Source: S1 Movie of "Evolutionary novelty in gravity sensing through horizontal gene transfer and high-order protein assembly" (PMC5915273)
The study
The authors examine the protein crystals found in the vacuoles of the giant single-celled sporangiophores (spore-bearing stalks) of the fungus Phycomyces blakesleeanus. These crystals sediment and take part in gravity sensing. The authors ask what the crystals are made of and what holds them together.

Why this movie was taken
It is part of a test of the chemical bonds in the crystal lattice. Octahedral crystals purified from sporangiophores (apparently wild type, strain NRRL155) were suspended in Tris-buffered saline on a slide, outside any cell. The reducing agent DTT, which breaks disulphide bonds, was added at one side of the coverslip to a final 50 mM. When it reaches the filmed crystals is not stated. Single greyscale panel with no fluorescent marker; it looks like transmitted light, but the contrast method is not stated (Olympus BX51 microscope, digital camera). The printed clock runs from 0.0 to 29.0 s over 59 frames, about 0.5 s apart. Scale bar 5 µm. The object at the upper left edge is not identified.

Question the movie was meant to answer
Does a reducing agent affect the crystals, and if so, how and on what time scale?

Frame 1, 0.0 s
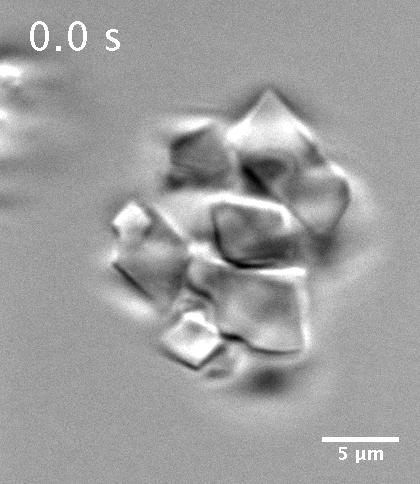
These are protein crystals from the vacuoles of *Phycomyces* sporangiophores, here freed from the cell. In the living stalk, a giant single cell, such crystals sediment through the vacuole when the cell is tilted, and their movement helps it sense gravity and correct its growth. That job needs a compact, dense particle, so the lattice must hold many protein copies together in the vacuolar fluid.

The experiment asks what kind of bond does this. DTT reduces disulphides between cysteines. If disulphides link neighbouring proteins, or keep each protein in the shape that packs, the lattice should weaken as DTT diffuses in; if non-covalent contacts suffice, the crystals should persist. With no living cell around them, any change must come from chemistry or physical forces rather than from cellular activity.

At this moment the lattices look intact. Roughly eight to ten crystals lie clumped together, from about 2 µm across to the top one, whose long edge is about 8 µm if the body at its right end is part of the same crystal. They keep straight edges, sharp corners and flat faces. Their diamond, square and pointed outlines fit octahedra seen from different angles. Their strong contrast against the buffer suggests densely packed protein. Either DTT has not yet arrived or it has not yet had a visible effect; one frame cannot tell which.

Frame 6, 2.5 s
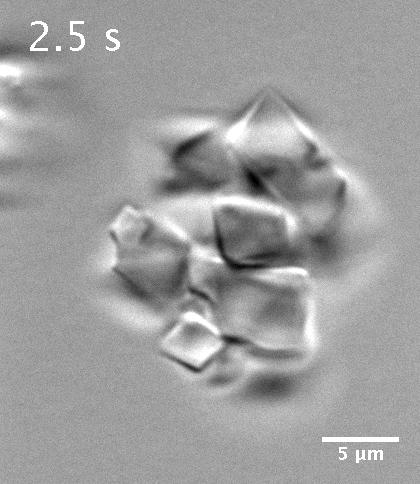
The crystals keep their size over these 2.5 s, so nothing yet shows that DTT has begun to open the lattice. The distance across the clump, from the top crystal's tip to the diamond's lower corner, stays within about 1%, and the top crystal's long edge does not lengthen. A lattice losing links should take up buffer and swell, or shed protein and shrink; neither can be measured so far.

What changes is sharpness and contrast. The right end of the top crystal becomes less distinct, the small crystal on the left dims until it stands out less from its larger neighbour, and the lower edge of the big square crystal turns from a thin line into a broader, softer band. The left-hand crystals also shift by a few tenths of a micrometre. The clump is therefore probably tilting or moving in depth, perhaps in liquid stirred by the added DTT, so that some facets leave focus. Early dilution of the protein could lower contrast too, and the two cannot yet be told apart. Edges that later recover would point to movement; lasting growth would point to a loosening lattice.

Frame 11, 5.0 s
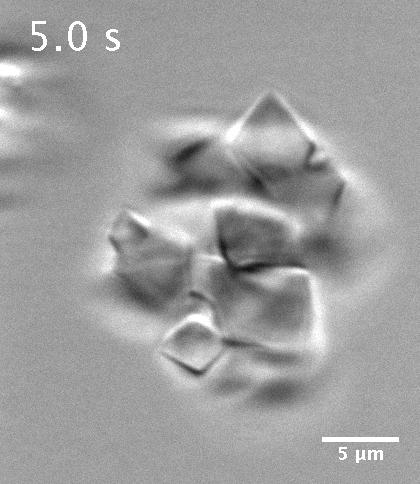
The lattices still hold their dimensions at 5 s: the clump spans the same distance as at the start to within about 2%, and no crystal grows by more than the blur of its own edges. DTT has therefore had no measurable effect on packing, or is acting without yet letting buffer in.

The crystals continue to change in appearance. The small diamond-shaped crystal's bright face turns grey while its corners stay almost where they were relative to each other. The large crystal on the left loses its crisp lower edge, and the square's free side spreads outward as a soft band. At the same time the top crystal's upper edges stay clear, and the small left crystal regains a clear edge. Neighbours that sharpen and soften together, in a clump that has shifted by up to about half a micrometre, fit tilting or movement in depth better than a chemical change, which should not restore any edge. Some thinning of the protein cannot be excluded from contrast alone, but no crystal has come apart or eroded.

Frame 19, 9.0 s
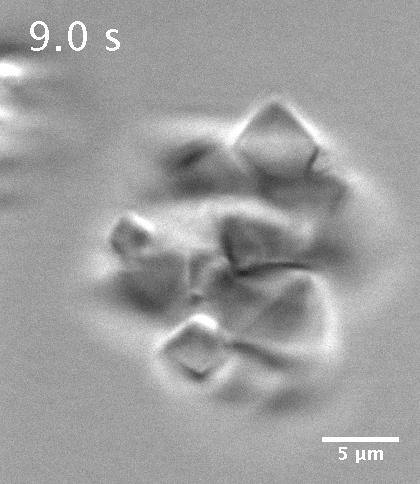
The clump is now at its softest, yet its crystals have still barely grown, so loosening by DTT is at most slight. Across the clump, distances between corners exceed those at the start by no more than about 3 to 5%, and the top crystal's long edge has not lengthened. The small diamond-shaped crystal is perhaps 5% wider than at 5 s, which its blurred edges make uncertain.

Much of the apparent change is movement. Since the start, the top crystal's tip, the diamond's lower corner, the small left crystal and the out-of-focus crystal below the square have all shifted in the same direction by roughly 0.7 to 0.9 µm, so the clump has drifted as a body and none of them need have been pushed by a swelling neighbour. The square crystal's free side moves outward by nearly 1 µm since 5 s and bows, but its corner advances only about 0.3 µm; most of that is an out-of-focus edge spreading, perhaps with a little real widening or tilt. The diagonal ridge that sharpens across the square also fits tilting. The clump is therefore probably being lifted or turned by liquid while the lattice remains essentially intact. No crystal has dissolved.

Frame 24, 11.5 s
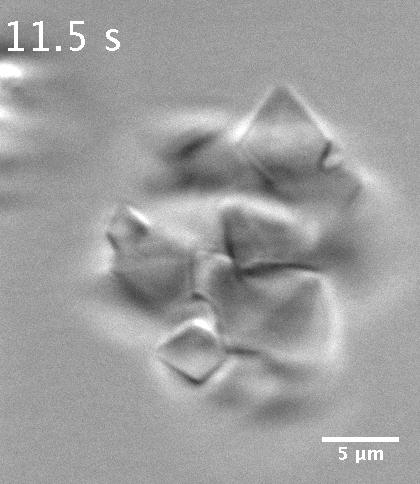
The lattices now begin to swell measurably. Until about 10 s the clump keeps its original span; by 11.5 s it is about 8% longer. The clearest case is the top crystal: its tip advances outward by nearly 1 µm, mostly in the last second and a half, and its outer corner also moves away while its inner corner stays nearly in place. The crystal therefore enlarges by roughly 5 to 10% rather than simply being pushed aside. DTT has probably now cut enough links for buffer to enter. Its upper edges stay straight, which suggests that the lattice expands as a connected network, with enough links left to keep the proteins in register.

The left crystal, the diamond and the square's inner parts start to look sharper again. Bond cutting should not sharpen an edge, so the earlier softening was probably in good part the clump moving out of focus, and the expansion is the first change that needs an explanation in the lattice itself. The diamond barely widens so far. Uneven timing could reflect DTT access or crystal size. No crystal has dissolved.

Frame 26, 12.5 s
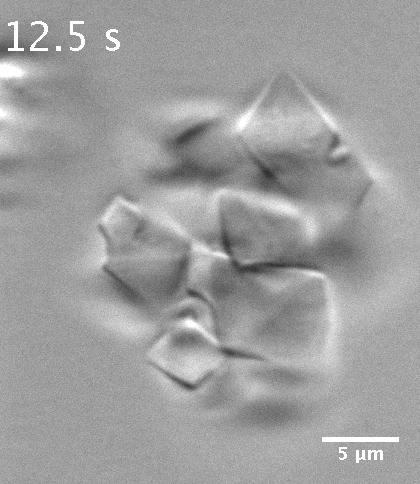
The swelling involves most of the clump and stays fast: in 1 s the clump grows by another 5 to 8%. The top crystal's tip advances by about another 1 µm while its inner corner moves far less, the triangular crystal above the square grows by about 5%, and the diamond, which had barely grown before, now widens by up to a tenth. The left crystal, back in sharp outline, is already about a tenth wider than at the start, and it also shifts outward.

Most crystals now show edges as crisp as at the beginning, so the blur between about 2 and 10 s was reversible and was not loss of the lattice. Yet their overall contrast does not return: it is clearly lower than in the first frame, and the top crystal's tip fades toward the contrast of the buffer as it extends. Growth with fading in focused crystals fits buffer diluting a lattice whose proteins remain linked; simple surface erosion should shrink it. Straight edges and corners survive, so enough connections, perhaps uncut disulphides or non-covalent contacts, still transmit the expansion across each crystal.

The square's free side stops advancing and looks straighter and sharper. No crystal has dissolved, and without a DTT-free comparison here, disulphide cleavage remains inferred.

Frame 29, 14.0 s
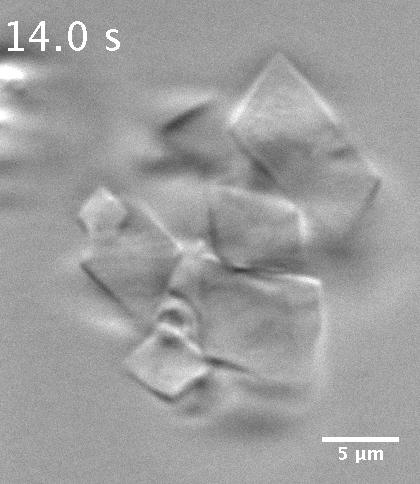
The crystals take up more buffer and keep stretching as connected lattices. Over 1.5 s the top crystal's upper edges lengthen by roughly 13 to 17%, while the large left crystal, the triangular one and the clump as a whole enlarge by about 8% and the diamond by about a tenth. If each grew equally in all directions, that would mean a quarter to a half more volume, with the same protein spread thinner. Since the start the clump has become about a quarter longer, nearly all of it in the last 4 s. Dimming outlines fit that dilution, most clearly in the triangular crystal, whose inner edge nearly vanishes.

The small crystal overlapping the left one and the diamond are carried outward by more than 1 µm, probably by their expanding neighbours. The square's free side shifts slightly inward although its body still seems to broaden, so the clump is also moving.

Facets and corners persist, and the notch in the top crystal's long edge smooths out until that edge runs almost straight from tip to outer corner. Enough contacts therefore still hold the proteins in register. DTT cutting only some of the links could explain this, but no crystal has yet dissolved.

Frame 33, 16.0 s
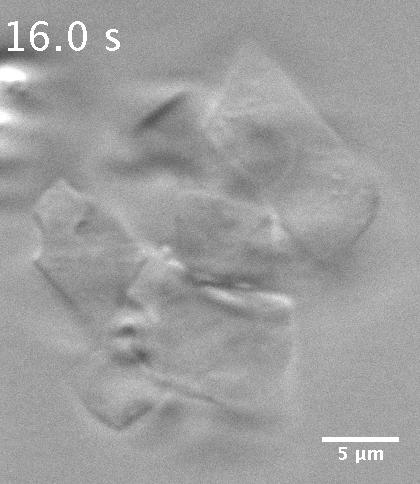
The lattices are moving from stretching toward losing their order, probably because too few links now remain to hold the swollen protein in register. The top crystal's long upper edge lengthens by roughly a fifth to a quarter in 2 s, to about 12 to 13 µm from 8 µm at the start, and its outer corner, sharp at 14 s, becomes rounded and faint. The diamond widens by about an eighth up to 15.5 s; its upper edges then vanish within the next half second, leaving mainly its lower tip. This gradual dilution followed by abrupt failure fits a network that stays connected until most of its cross-links are cut.

The small left crystal's boundary with its large neighbour weakens, so they may be overlapping as very dilute protein. The out-of-focus crystal beside the top one keeps its dark edge, and the object at the far left stays bright, which argues against a general loss of contrast. The clump also shifts by about 2 to 3 µm toward the side of the far-left object, perhaps through flow as well as uneven swelling, so displacement alone does not measure growth.

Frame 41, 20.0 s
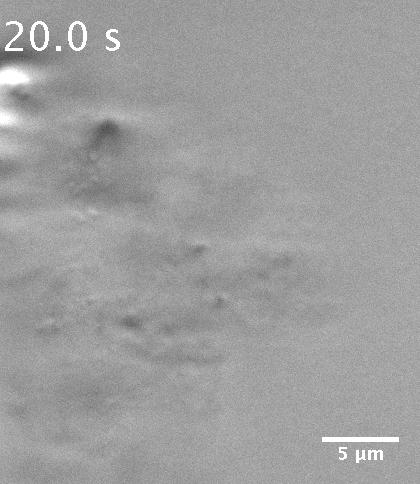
The lattices now lose their visible form, probably because too few links remain to keep the swollen protein together as crystals. The large left crystal and the diamond fade first, between 16.5 and 17.5 s, although drift also carries the left one partly out of view. The top crystal holds on longer: by 18 s its upper edge is about 16 µm long, roughly twice its starting length, and still straight while nearly matching the buffer; by 19 s only a faint, rounded arc is left, and by 20 s that is gone too. If it grew equally in all directions, its protein was spread through something like eight times the original volume. A connected network thus seems to stretch until it is almost invisible, with no sign of breaking into angular fragments. The square's free side fades over the same interval and leaves a trace at 20 s. Only the out-of-focus crystal near the far-left object still has a distinct, angular top.

Faint patches and dark specks remain where the crystals were, perhaps dilute protein, undissolved remnants or trapped debris. They keep drifting, by about 4 µm since 16 s, toward the field edge. The specks stay distinct and the far-left object stays bright, so focus loss alone is unlikely. Contrast cannot separate full dissolution from extreme swelling. Still, most crystals go from first measurable swelling, at about 10.5 s, to invisible in roughly 9 s, supporting disulphide-dependent cohesion without proving it.

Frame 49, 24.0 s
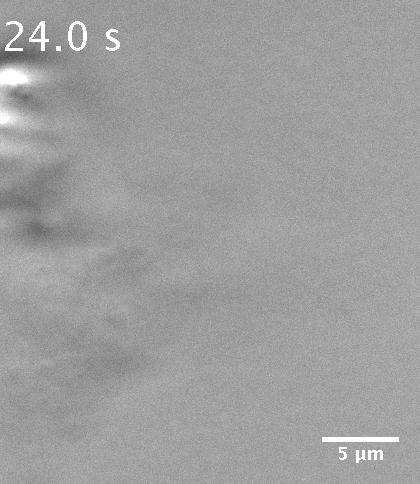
The last recognisable lattice now gives way, and its protein spreads into the buffer. Near the far-left object, one body still shows an angular tip at 20.5 s and a straight edge with two faint lines beneath it at 21.5 s, then blurs into a shapeless patch by 22.5 s. It is the out-of-focus crystal that kept its dark edge at 16 s and has drifted here. Its delay could reflect later DTT access, greater size or depth.

Flow carries the remains away as they disperse. The last crystal moves about 4 µm toward the field edge between 20 and 22.5 s. The specks left at the outer end of the top crystal move faster: they appear to draw together, pass below the rest as a granular ring a few micrometres wide at 21.5 s, and are near the field edge by 22 s. The ring is thus probably a remnant of that crystal swept along, though passing debris is possible. The specks nearer the middle drift more slowly and fade in place. Loss of material from view therefore does not measure how fast the protein dissolves.

The bright far-left object persists, so it probably differs from the crystals in composition. No lattice re-forms, which fits sustained loss of cohesion.

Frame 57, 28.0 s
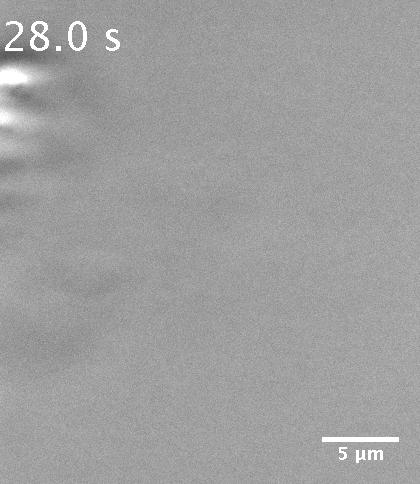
The protein released from the crystals is now mostly dispersing, and the buffer holds nothing recognisable as a lattice. The dark material beside the far-left object, the remains of the last crystal, stays distinct until 24.5 s, loses much of its contrast by 25.5 s, then fades more slowly toward the field edge. An oval patch about 4 µm across, clearest at 24.5 s, also weakens by 25.5 s. It is the residue of the triangular crystal's free corner, which has drifted here steadily since the crystal lost its outline, so it is a last trace of one lattice rather than new material. Faint, shapeless patches remain at 28 s, perhaps dilute protein or out-of-focus material.

Diffusion should spread freed protein, while flow carries some out of view, so fading cannot be read as a dissolution rate. The far-left object stays bright, so contrast has not failed generally. No crystal re-forms. Swelling, dilution and loss of the lattice in sequence fit cohesion that depends on disulphides, though only a DTT-free control could exclude dilution or flow, and the movie cannot show which cysteines are linked.

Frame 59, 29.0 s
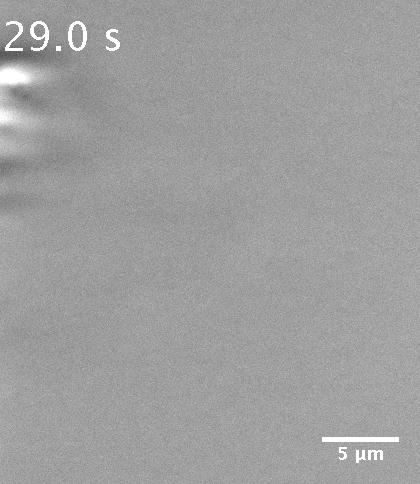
The last visible remains of the crystals are clearing, and flow removes at least some of them. Both faint patches, possibly dilute protein, move about 1.3 µm toward the field edge between 28 and 28.5 s while keeping their shape, a drift of two to three micrometres per second. By 29 s both have weakened, the upper one so much that it can hardly be made out and the lower to a trace. Shared movement without spreading supports the flow suggested at 28 s: diffusion alone would spread a patch rather than carry it along. The far-left object barely changes, so focus has not simply been lost.

No lattice re-forms by the end. The crystals kept their size until about 10 s, then swelled and thinned, and had lost recognisable form by about 22.5 s. That progression probably reflects DTT cutting disulphides that hold the protein together, either directly between neighbours or by keeping each protein in a shape that packs. This movie cannot separate the two, and it lacks a DTT-free comparison.

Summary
In the living sporangiophore, dense vacuolar protein crystals sediment and help the cell sense gravity. Here they are isolated, so the changes reflect chemistry and physical forces, not cellular activity. At 0.0 s the clumped crystals have sharp facets. Until about 10 s they soften and shift by up to about 1 µm, but their dimensions stay within about 5% and most edges sharpen again by 12.5 s, so this phase is mostly the clump moving or tilting out of focus. Measurable swelling starts at about 10.5 s. By 14.0 s the clump is about a quarter longer than at the start, yet the diamond and the top crystal keep straight edges and corners, and contrast has fallen. This fits buffer entering a lattice whose proteins are still linked, probably because DTT has cut some disulphides. From about 16 s the crystals fail one after another: the diamond's upper edges vanish within half a second, while the top crystal stretches to roughly twice its starting edge length by 18 s and is gone by 20 s. The last angular body becomes shapeless by 22.5 s. Faint remnants then disperse, partly carried off by flow, and by 29.0 s almost none remain. No lattice re-forms.

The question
The movie answers the question partly. After DTT addition, the crystals swell, thin and lose recognisable form: compare 0.0 and 9.0 s (compact, faceted, the same size though blurred at 9.0 s), 14.0 s (enlarged, fainter, still faceted) and 20.0 s (mostly shapeless traces). Most go from first measurable swelling to invisible in roughly 9 s, and the last by about 12 s. DTT's arrival time is unknown, so the true reaction time is too. The result supports disulphide-dependent cohesion, but without a buffer-only comparison it cannot exclude dilution or flow. The study's companion movie is no such control: there SDS also makes octahedral crystals fade within several seconds. Because SDS disrupts non-covalent contacts rather than cutting disulphides, those contacts probably matter as well. This movie cannot show which cysteines are linked, or separate links between proteins from bonds that stabilise each protein's fold. Contrast alone cannot prove complete dissolution.

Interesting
1. The crystals swell while keeping their facets, the top one to about twice its edge length, then lose form abruptly. The lattice may behave as a cross-linked gel that fails below a threshold number of links. The swelling is well supported, though tilt and focus affect its exact size; the threshold is a guess. Varying DTT concentration while tracking single crystals by diffraction or quantitative phase imaging would test it.

2. Neighbouring crystals respond at different times: the diamond fails before the top crystal, and one near the far-left object lasts until about 22 s. DTT access, size or bond density could differ. The staggering is clear, its cause uncertain. Rapid, uniform DTT exchange around separated, size-matched crystals would separate these.

3. Dark specks remain at 20.0 s after most lattices have gone; some stay where a crystal's corner was and others are swept away. They could be material held by other bonds, or debris. Confidence is low, since they soon fade or leave. Immobilising crystals, then staining for protein, lipid and nucleic acid or using mass spectrometry on the residue, would identify them.

